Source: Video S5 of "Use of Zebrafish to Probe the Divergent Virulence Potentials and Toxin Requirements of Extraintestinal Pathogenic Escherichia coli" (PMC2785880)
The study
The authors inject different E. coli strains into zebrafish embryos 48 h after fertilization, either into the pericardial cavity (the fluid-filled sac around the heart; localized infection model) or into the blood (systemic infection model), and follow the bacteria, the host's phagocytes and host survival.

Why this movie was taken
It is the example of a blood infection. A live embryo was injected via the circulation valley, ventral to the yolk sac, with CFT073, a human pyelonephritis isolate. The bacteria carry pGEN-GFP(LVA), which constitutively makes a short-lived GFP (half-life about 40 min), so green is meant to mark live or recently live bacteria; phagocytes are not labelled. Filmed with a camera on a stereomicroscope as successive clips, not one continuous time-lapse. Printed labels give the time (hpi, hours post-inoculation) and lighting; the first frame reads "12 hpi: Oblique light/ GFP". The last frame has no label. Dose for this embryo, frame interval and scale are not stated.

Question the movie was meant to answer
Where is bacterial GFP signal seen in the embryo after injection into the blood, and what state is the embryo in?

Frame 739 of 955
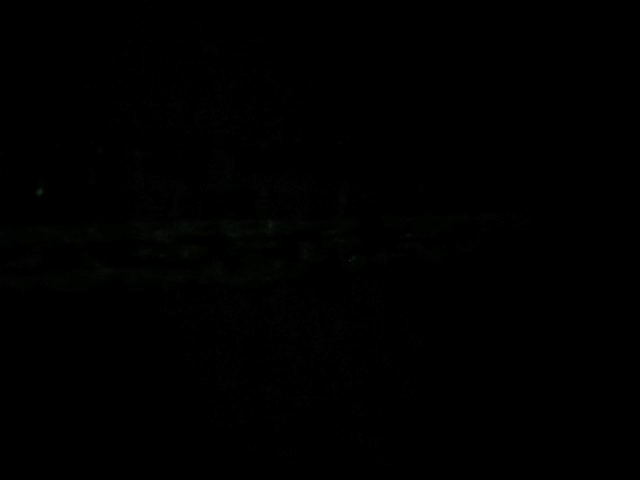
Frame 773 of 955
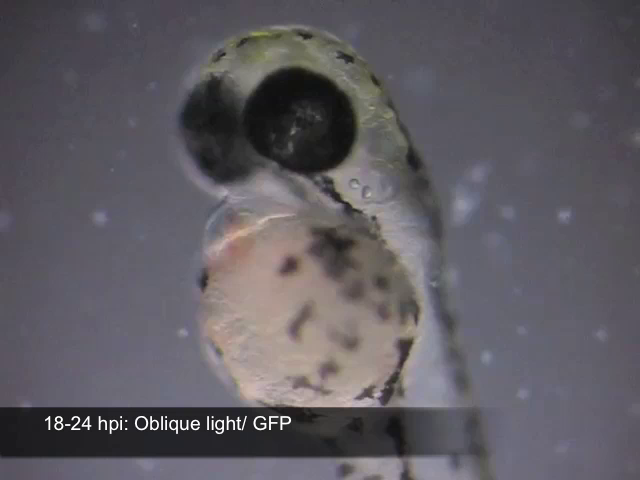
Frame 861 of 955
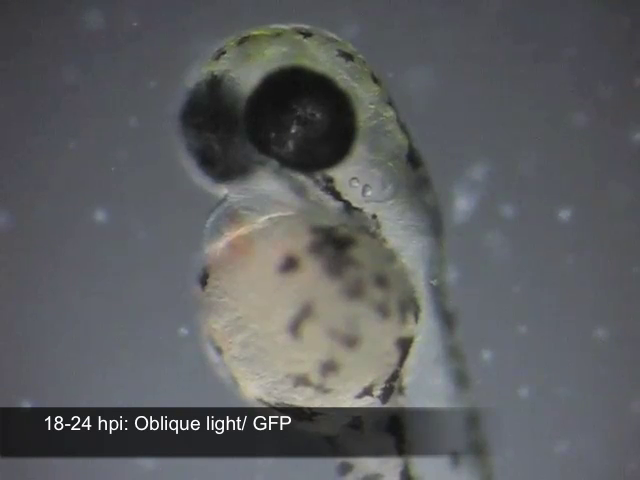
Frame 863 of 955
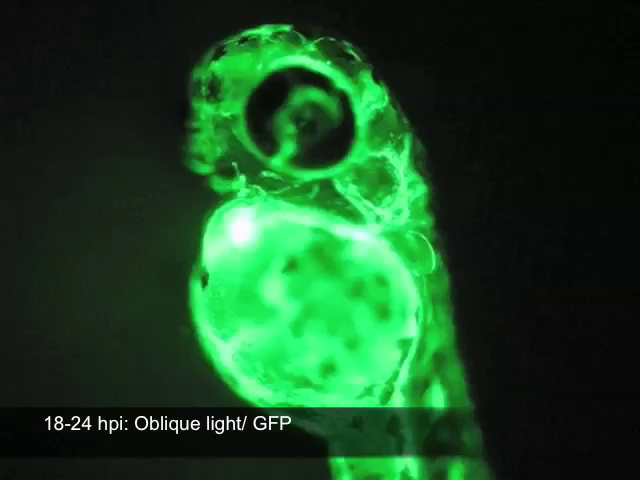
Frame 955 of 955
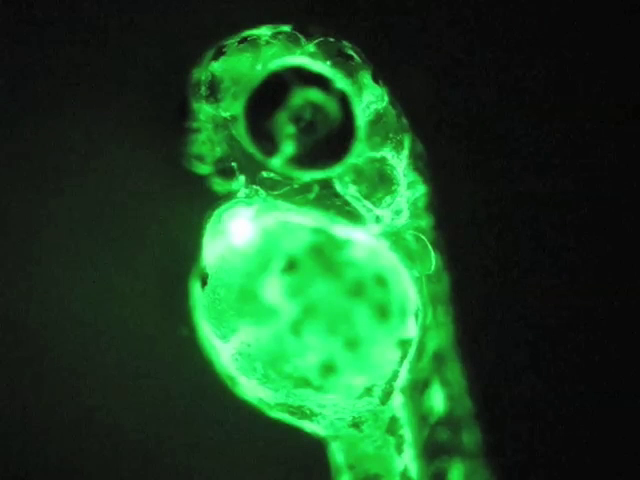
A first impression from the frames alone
The heart shows no detectable beat at 18-24 hpi while the body remains structurally intact. Frames: at 12 hpi two GFP-bright lobes exchange brightness every 15-16 frames. At 18-24 hpi the reddish inflow patch, the clear sac and the GFP surroundings are still for several times that interval, in oblique light and in fluorescence. Eyes, otoliths, yolk and body outline look normal, and there is no marked pericardial swelling. Inference: pumping was lost or greatly weakened before visible tissue breakdown or oedema, which suggests fairly abrupt failure rather than slow congestive failure. Toxin or inflammatory injury to the heart, blocked flow, or anaesthesia are all possible causes.

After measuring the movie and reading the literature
No heartbeat seen 18-24 hours after infection
In 1 of 1 zebrafish embryos filmed 18-24 hours after E. coli CFT073 was put into the blood, the heart shows no measurable beat, whereas beating was plain at 12 hours; this is the death that the paper itself scores and reports for most such fish.

What the film cannot show comes first: blood flow at 18-24 hours was not filmed in the tail, the embryo was not proven to be the same one as at 12 hours, and nothing was filmed in between. The claim is therefore about one embryo, in one usable clip.

At 12 hours after CFT073 entered the blood the heart was working. Two green lobes traded brightness every 15-15.6 frames, and in oblique light the heart moved 14 times more than the head at that rhythm. At 18-24 hours the heart region is no more variable than the head, at the old rhythm (0.24 against 0.26) or at any tested period from 9 to 60 frames (ratio 0.83-1.01).

The test could have seen a beat. Shrinking the 12-hour clip to the later magnification left the beat obvious, and a quarter of that motion added to the later clip was detected; a tenth was not. Half-size beats slowed two- to fourfold, and a single half-size beat, also stood out; quarter-size slow beats did so only weakly. The clip is not a frozen frame, because the embryo shakes. The fluorescent clip is mostly saturated; its red and blue channels are slightly higher in the heart than the head and settle nothing.

Other movies broadly fit. Uninfected embryos (2 of 2 usable clips) and sick survivors (3 of 3) beat. The pericardial CFT073 embryo beats at 0-6 and 12 hours, with no clear beat in dark field at 18-24 hours. There the heart is slightly above the body (1.05-1.23) and a spot beside the trunk moves, so its death is not proven; its late green clip is unusable.

The explanation is ordinary: the fish is dead or dying. The paper defines death as loss of heart rhythm and blood flow, and this movie's caption says that most CFT073-infected fish will have died by 18-24 hours. Survival and titres agree. Anaesthetic while filming is not described in the passages read, but embryos were kept without tricaine.

The first reader's inference of abrupt failure before tissue damage or oedema is not supported. Timing was not filmed, oedema was not measured, and green signal pervades the head and yolk, so an intact outline does not mean intact tissue. The cause is untested; the haemolysin mutant still kills most embryos from the blood. The same lab later reported early tachycardia, leak and oedema, less marked with CFT073 than F11. The stillness is real within these limits, and it is the paper's own endpoint.

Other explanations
1. Very weak or very rare beat (moribund, not dead): the test misses 0.1x motion and beats outside the clip. About 5%; same terminal course.
2. Anaesthesia: tricaine was used before injection; embryos were then kept without it. Anaesthetic during filming is not described in the passages read. Hearts beat at 12 hpi and in S3 and S6, but whether those were filmed under the same conditions is not stated. About 2%.
3. Imaging artefact: against for oblique light, since real shake is recorded and shrunken or added motion is recovered. For the GFP clip saturation is a real limit. About 1%.
4. Different embryo at 18-24 hpi: not settled, pigment not matched. Would not alter the stillness but would undercut a within-embryo change.
5. Cause (haemolysin, inflammation, blocked flow): untested in the movie. In Fig 3C the hlyA mutant in blood still kills most embryos, somewhat later, so haemolysin is not the sole cause of death.

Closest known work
PMC2785880 (source, opened by passages): nearest; same strain, route, time and event, with death defined by lost heartbeat and flow. Differs only in plotting survival, not a heart trace.
PMC4894679 (opened by passages): same lab, CFT073 and F11 in blood; tachycardia in infected embryos at 6 hpi, vascular leak, pericardial oedema with both strains but more marked with F11; death defined as absence of heart contraction and flow.
PMC5264452 (opened by passages): E. coli O78 K46 in blood, all dead between 12 and 18 hpi, same criterion; different strain.
PMC3033377 (opened by passages): IHNV larvae, flow stops while the heart still beats more weakly, then death; a virus, and a contrast in order of events.
Left as new: only a measured amplitude limit in one clip, not a biological finding.

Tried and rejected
Whole-frame difference as a beat measure: dominated by the 24-frame codec cycle. Unregistered SD at 18-24 hpi: edges are whole-body shake, much reduced by registration. Green channel of the 18-24 hpi GFP clip: saturated; red and blue used, inconclusive. S4 24 hpi GFP rim (apparent period 13.8): p99 7.1 falls to 3.7 on registration but is not abolished; the mean is flat; judged unusable. Flow at 18-24 hpi: yolk rim and trunk SD 0.74 and 0.77 against 0.59 in medium, but no positive control for flow at this magnification, so no claim. S2 as an anaesthesia test: too small, dominated by inoculum.

